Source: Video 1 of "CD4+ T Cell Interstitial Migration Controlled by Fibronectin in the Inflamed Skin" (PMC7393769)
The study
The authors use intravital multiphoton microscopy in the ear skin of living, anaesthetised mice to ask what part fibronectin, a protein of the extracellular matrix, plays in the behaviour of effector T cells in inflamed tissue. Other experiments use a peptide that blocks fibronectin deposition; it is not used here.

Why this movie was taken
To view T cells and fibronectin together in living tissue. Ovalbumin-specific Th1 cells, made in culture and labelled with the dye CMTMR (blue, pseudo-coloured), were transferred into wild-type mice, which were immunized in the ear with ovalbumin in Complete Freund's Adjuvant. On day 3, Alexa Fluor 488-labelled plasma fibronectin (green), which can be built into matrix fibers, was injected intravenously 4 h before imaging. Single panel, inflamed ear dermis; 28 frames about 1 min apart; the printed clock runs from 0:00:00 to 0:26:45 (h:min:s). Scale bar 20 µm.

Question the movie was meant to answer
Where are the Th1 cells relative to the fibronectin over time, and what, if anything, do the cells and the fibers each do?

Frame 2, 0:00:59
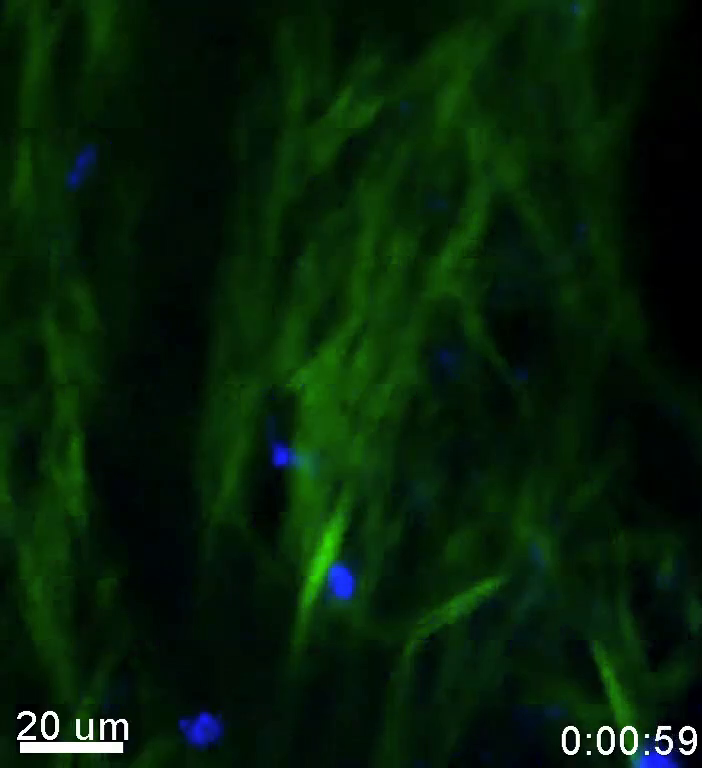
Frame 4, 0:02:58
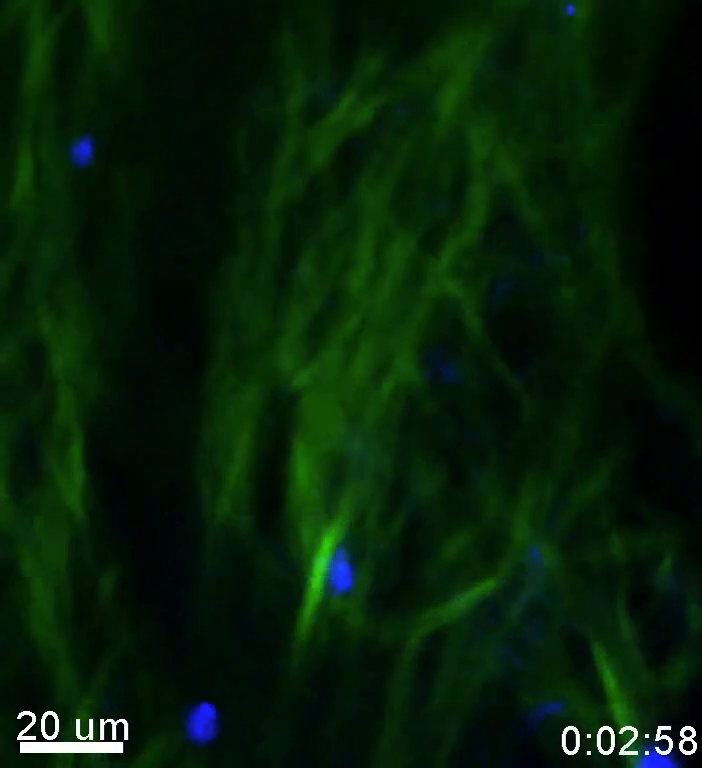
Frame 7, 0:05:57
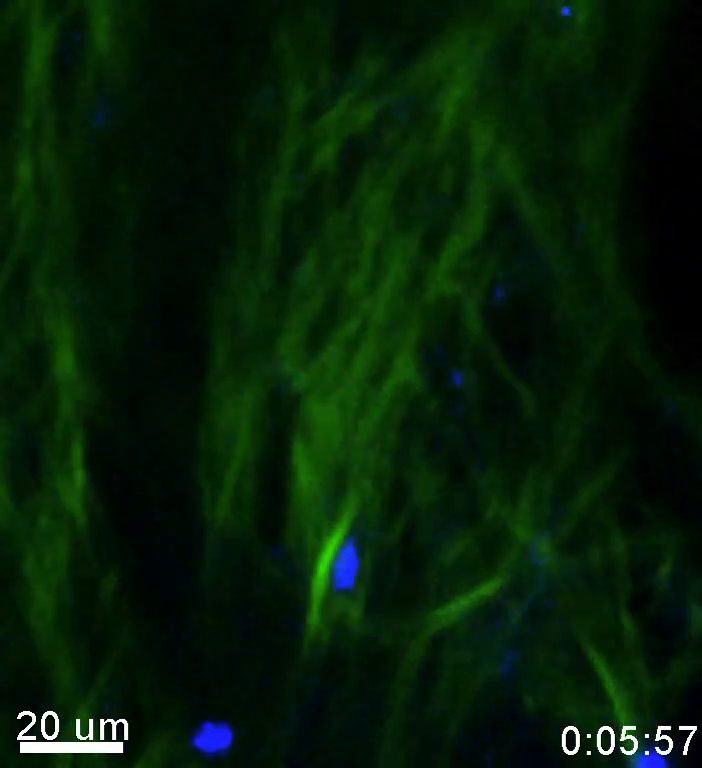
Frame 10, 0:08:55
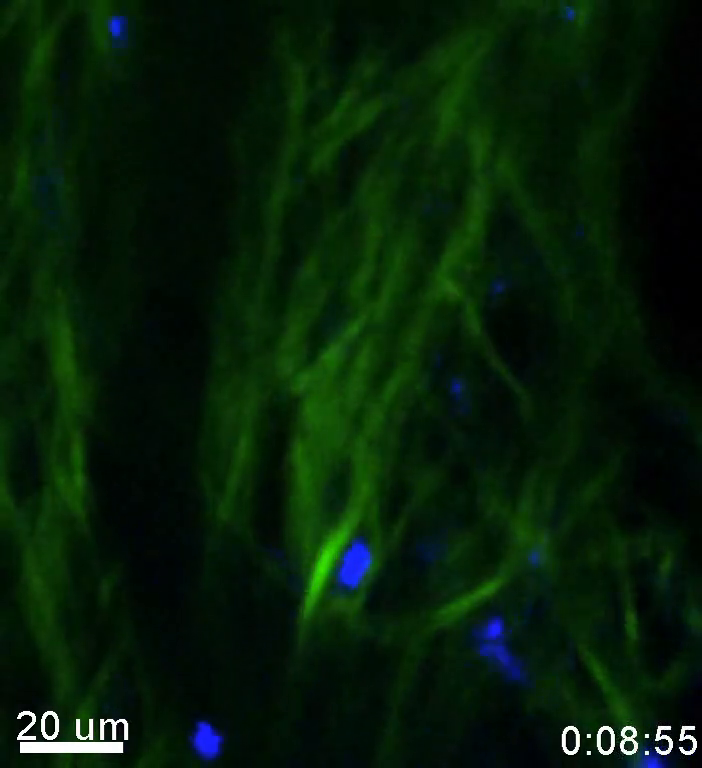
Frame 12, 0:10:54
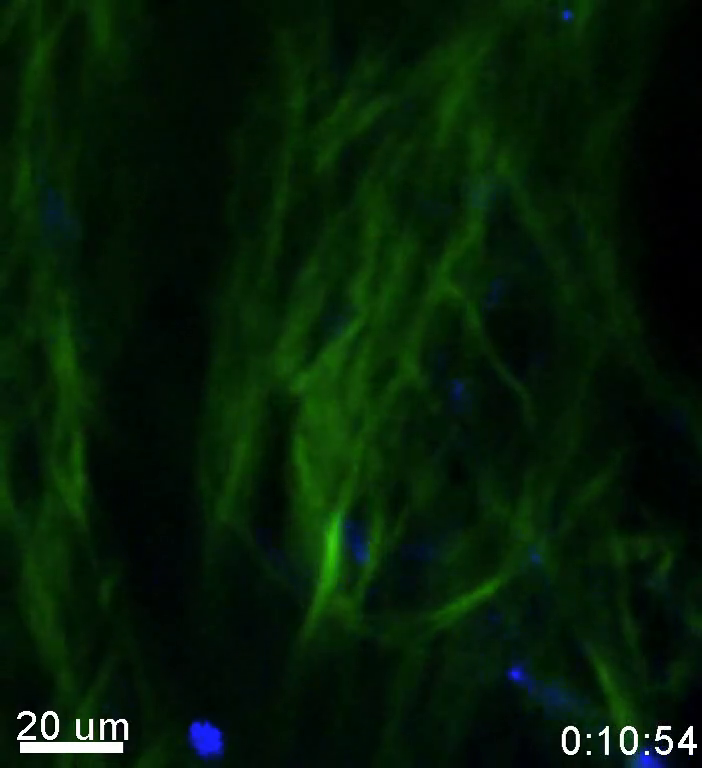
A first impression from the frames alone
A single strand bows around its Th1 cell, swings upright as the cell fades and later curves again. Seen: the strand is nearly straight at frame 2, arced around the cell in frames 4-8, straighter and slanted in frames 9-11, upright in frames 12-15 and curved again by frames 16-17. Neighbouring bundles change much less. Inference: one migrating T cell may be bending a fiber reversibly, by pushing from its concave side or pulling the ends inward. T cells usually squeeze through gaps with weak adhesion (established), so visible fiber bending would be notable. The largest displacement comes as the cell fades, which fits release or a last tug. A local tilt or depth change remains possible.

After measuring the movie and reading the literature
Fibronectin strand bends around a passing T cell
In inflamed mouse skin, one bright fibronectin strand changes shape by about 2 micrometres beside one T cell and relaxes after the cell is gone, an event the authors already trace in Figure 1D and describe as temporary fiber deformation.

Two tests the claim needs cannot be run here: the strand's position in depth, and an intervention showing that the cell causes the bend. A third, frame-by-frame coupling of slit and cell during frames 1-11, came out against (Spearman 0.24, p=0.48).

What is seen is one event. A Th1 cell sits against the brightest fibronectin strand. The midline is nearly straight at frame 2, bows away from the cell by 1.3-2.6 µm in frames 4-8, and by frames 12-15 its upper half is almost vertical. Fibronectin motion between frames 10 and 14 has a median of 1.22 µm here and 0.26 µm elsewhere, with sub-pixel drift over frames 10-19. Around bright blue objects, 1 of 9 shows clearly raised motion, the target; the other eight stay at or near background. A dim cell in the left bundle, where one ridge becomes two, is a probable second case.

The first reading needs three corrections. The strand kinks rather than swings, since its lower half keeps its tilt. Frames 16-17 are relaxation, not new bending. The strand is one of a pair and the cell lies between them. The upper slit opens from 5.6 to about 9.5 µm as the cell reaches it and is 6.7 µm by frame 22.

The best explanation, at about 55%, is that this cell splays two flexible strands which then relax. Cause, force direction and mechanism are untested. Outward pushing fits better than a tug because the strand beside the cell lies further from it. Several results weaken this. The second strand brightens and dims as the shape changes, as a local depth change would give, and stacks were taken every 4 µm. The gap is also wide at frame 1 and again at frame 28, without the cell in it at frame 28. Sag and tilt vary about as much in some other segments, partly through tracing errors, so the flow map and direct view carry the case.

The paper already reports it. Figure 1D shows this cell with both strands traced at four times: straight, bowed, splayed, straight again. The text calls it temporary deformation by cells that may push or pull. Figure S1 shows association only. Transient path dilation by outward pushing is known for dendritic cells. Other opened movies cannot test it. What remains is a small, unproven refinement.

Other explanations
1) Local depth or tilt change sampling a bent strand at different heights, about 25%. For: 4 µm z-step; cell fade, second-strand brightening (44 to 80) and shape change coincide. Against: neighbouring bundles hold still and the shape returns near its start. Not excluded; may also act together with real splaying.
2) Pulling on the strand or its ends, about 10%. For: lower part about 2 µm right in frames 13-15. Against: beside the cell the strand lies further from it.
3) An unlabelled host cell moves the strand, about 5%; not visible here.
4) Whole-field drift, under 3%.
5) Colour bleed or trace error, under 3% for the whole event: the shape is plain by eye and outlasts the blue, though single sag values carry trace error.

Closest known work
PMC7393769 (opened): same event and interpretation, drawn in Fig. 1D. Left over: only measurement, a count of 1 of 9, and an untested lean to splaying over pulling.
PMC12307229 (opened, passages): dendritic cells push outward with central actin, transiently dilating a path and displacing beads and collagen fibers. Same kind of deformation; differs in cell and matrix, not fibronectin in skin.
PMC5063845 (opened, passages): review of T cell interstitial migration; matrix as scaffold for pushing and rear squeezing; no fiber bending found in the passages.
PMC12889812 (search abstract only): neutrophils dilate paths between epithelial cells in zebrafish.

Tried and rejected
Whole-field motion: rejected. 'Last tug' at fading: not supported. General claim that Th1 cells here bend fibers: not supported, 1 of 9 bright objects. Frame-by-frame coupling before frame 11: not significant. Sag and tilt as a specific measure: failed its control segments. First gap trace jumped to other strands, restricted in a check. Videos 2, 3 as controls: no fibronectin.

